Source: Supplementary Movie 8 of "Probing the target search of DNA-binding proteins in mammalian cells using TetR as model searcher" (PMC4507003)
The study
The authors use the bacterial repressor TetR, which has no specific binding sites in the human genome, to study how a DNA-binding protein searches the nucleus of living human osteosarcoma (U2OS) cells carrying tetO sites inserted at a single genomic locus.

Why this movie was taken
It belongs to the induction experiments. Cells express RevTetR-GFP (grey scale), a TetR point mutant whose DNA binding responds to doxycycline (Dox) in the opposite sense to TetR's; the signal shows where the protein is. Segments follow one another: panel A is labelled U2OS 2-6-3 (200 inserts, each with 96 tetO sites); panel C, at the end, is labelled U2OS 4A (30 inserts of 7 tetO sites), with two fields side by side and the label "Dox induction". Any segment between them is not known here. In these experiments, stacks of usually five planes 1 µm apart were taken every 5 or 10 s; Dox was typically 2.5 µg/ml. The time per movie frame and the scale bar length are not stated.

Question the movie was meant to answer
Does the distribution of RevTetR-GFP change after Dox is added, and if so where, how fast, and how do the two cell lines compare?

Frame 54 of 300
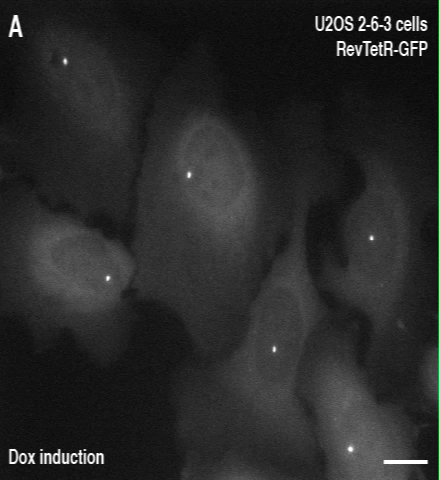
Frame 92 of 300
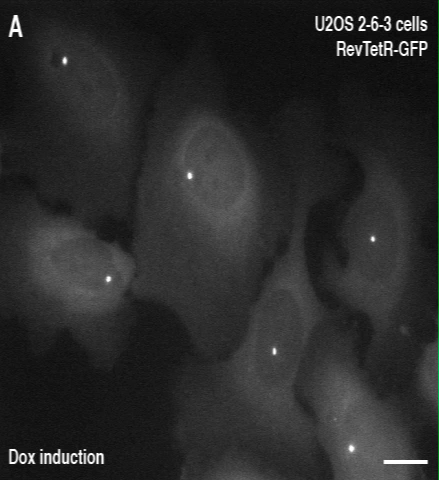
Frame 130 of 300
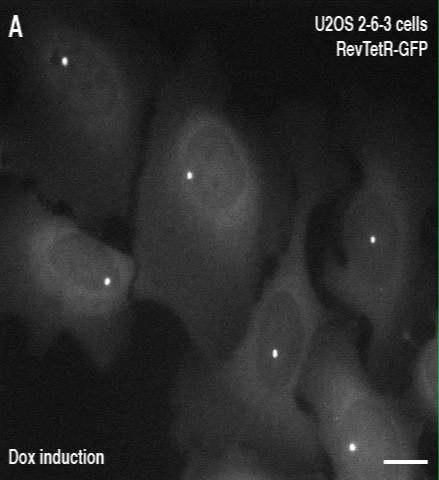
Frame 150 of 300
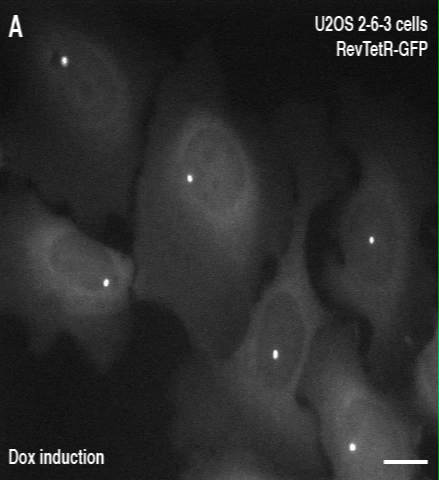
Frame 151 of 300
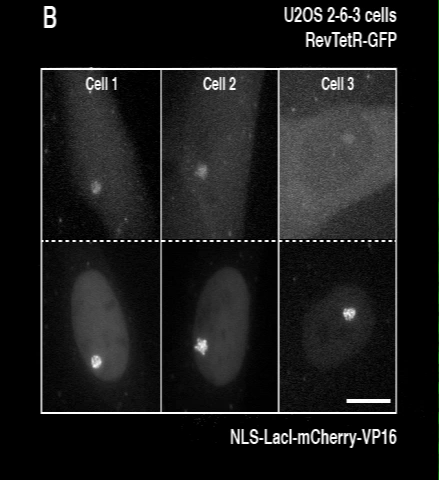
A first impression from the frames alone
Nuclei dim relative to adjacent cytoplasm as the 2-6-3 array loads, suggesting the array acts as a sink that outpaces nuclear import. Seen: nuclei that were barely distinct before Dox become darker than the cytoplasm beside them as the foci grow, and do not visibly refill by frame 150. Known: RevTetR-GFP is a dimer of roughly 100 kDa, and the array holds about 19,200 sites. Inference: tetO capture lowers the free nuclear pool faster than pore passage replaces it, so late loading would be limited by import rather than by target search. The change is modest. The elongated nucleus was already slightly dimmer before Dox, and better focus or Dox-altered transport could contribute.

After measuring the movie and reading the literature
Nuclei dim slightly as the DNA array fills
When a drug makes a fluorescent DNA-binding protein pile onto one giant DNA array, the rest of all six measured nuclei fades by about 5 to 11 percent, but the array's gain accounts for only part of this, and nothing shows that entry into the nucleus limits loading.

The decisive controls are missing: no cell without tetO, no photobleaching, no unclipped volume data. What follows separates what is seen from what is guessed.

RevTetR-GFP spreads through nucleus and cytoplasm until doxycycline turns on its DNA binding and it gathers on one array of about 19,200 sites. The first reader saw nuclei darken meanwhile and proposed a sink that outruns nuclear import.

The darkening is there. Once brightness changes shared by the whole field are removed, six of six panel A nuclei fade by 4.6-11% at frames 135-150, departing from baseline at frames 38-54. Cytoplasm disks drift too: only three of six nuclei are convincing alone, but six random disks average as low in 0.13% of draws. Two of three panel B cells agree, despite a background jump. In 4A cells, with 210 sites, three of four nuclei do not fade and one does by 3.6%. Nuclear texture is stable in three nuclei and shifts slightly in others.

A sink explains part at best. At frames 50-60 array gain is 0.49-0.95 of nuclear loss in five of six cells, and exceeds it in the sixth. Later the loss is 1.4-3 times larger than the gain in all six, and it lags the array in four of six. The array ends at 2.0-5.3% of nuclear signal; the authors' unclipped profiles also suggest a small share. Clipping and out-of-focus light blur this comparison, but a second contribution to late dimming, such as bleaching, shape change or redistribution, seems likely.

Import-limited loading is not supported. In the central cell the array is near plateau by frame 65 with about 96% of nuclear signal left. Slow late growth occurs in two of six cells, where clipping is severe.

The source paper shows the darker nuclei in Fig. 4a without comment and uses the concentration measured before Dox. With its constants a closed nucleus at 100 nM should lose half its free protein. Yet its rates stay linear down to low concentration, which speaks against strong depletion. Fewer bound dimers, exchange with cytoplasm or optical dilution could reconcile these; the movie cannot choose.

The nearest results are the source paper itself and bound-versus-free accounting at lacO arrays in yeast; decoy sequestration is established theory. What is left as new is a small measured time course in six cells.

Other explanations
1) Uneven bleaching, cell shape or thickness change as the main cause (about 30%). For: cytoplasm placebo disks drift up to about 9%; cells move; late loss continues past the spot plateau. Against: 6 of 6 nuclei share sign, 0.13% of placebo draws do, and the map follows nuclear outlines. 2) Dox alters transport or retention without tetO (about 8%). For: no tetO-free control; loss exceeds spot gain. Against: 3 of 4 4A nuclei do not fall. 3) Focus drift (about 7%). For: texture shifts in E and BR. Against: stable in UL, C, L, three of the nuclei with larger loss. 4) Background or medium change (about 5%). For: background jump in panel B, common dip in panel A. Against: panel A empty regions return to baseline while nuclei stay dim. 5) Import-limited late loading (about 7%, a stronger form of the sink). For: slow second phase of spot growth in 2 of 6 cells (UL, E). Against: most nuclear signal remains, 4 of 6 spots are near plateau, clipping distorts late values.

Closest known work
Nearest: PMC4507003 (source, opened): same field in Fig. 4a, with constants implying depletion; it does not measure nuclear loss. What is left as new is only the measured size and time course of the dimming. PMC6765135 (opened at keyword passages): bound versus free LacI-GFP at lacO arrays in yeast; same accounting, static, no nuclear loss. PMC4374843 (opened at keyword passages): theory of decoy sites sequestering a transcription factor; no imaging. PMC9437005 (opened at keyword passages): large proteins cross nuclear pores passively but slowly, with no sharp cutoff; bears on slow exchange, not on arrays. PMC7826281 (not opened, abstract): decoy sites in E. coli. Nine searches found no report of this exact depletion.

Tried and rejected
Plain nuclear/ring ratio replaced by whole-frame regression because all regions share a 5-10% dip. Rim sharpness invalid because its mask covered the image; first texture measure contaminated by spot wings, redone. Panel B script failed once; in the redo cell 3's channel offset was wrong (dy 261), so cell 3 rests on an ellipse (0.996 to 1.026) and is weak. My earlier statement that loss lagged in all six cells did not survive the bootstrap: 4 of 6. Movie 2 reverse test lacked sensitivity.

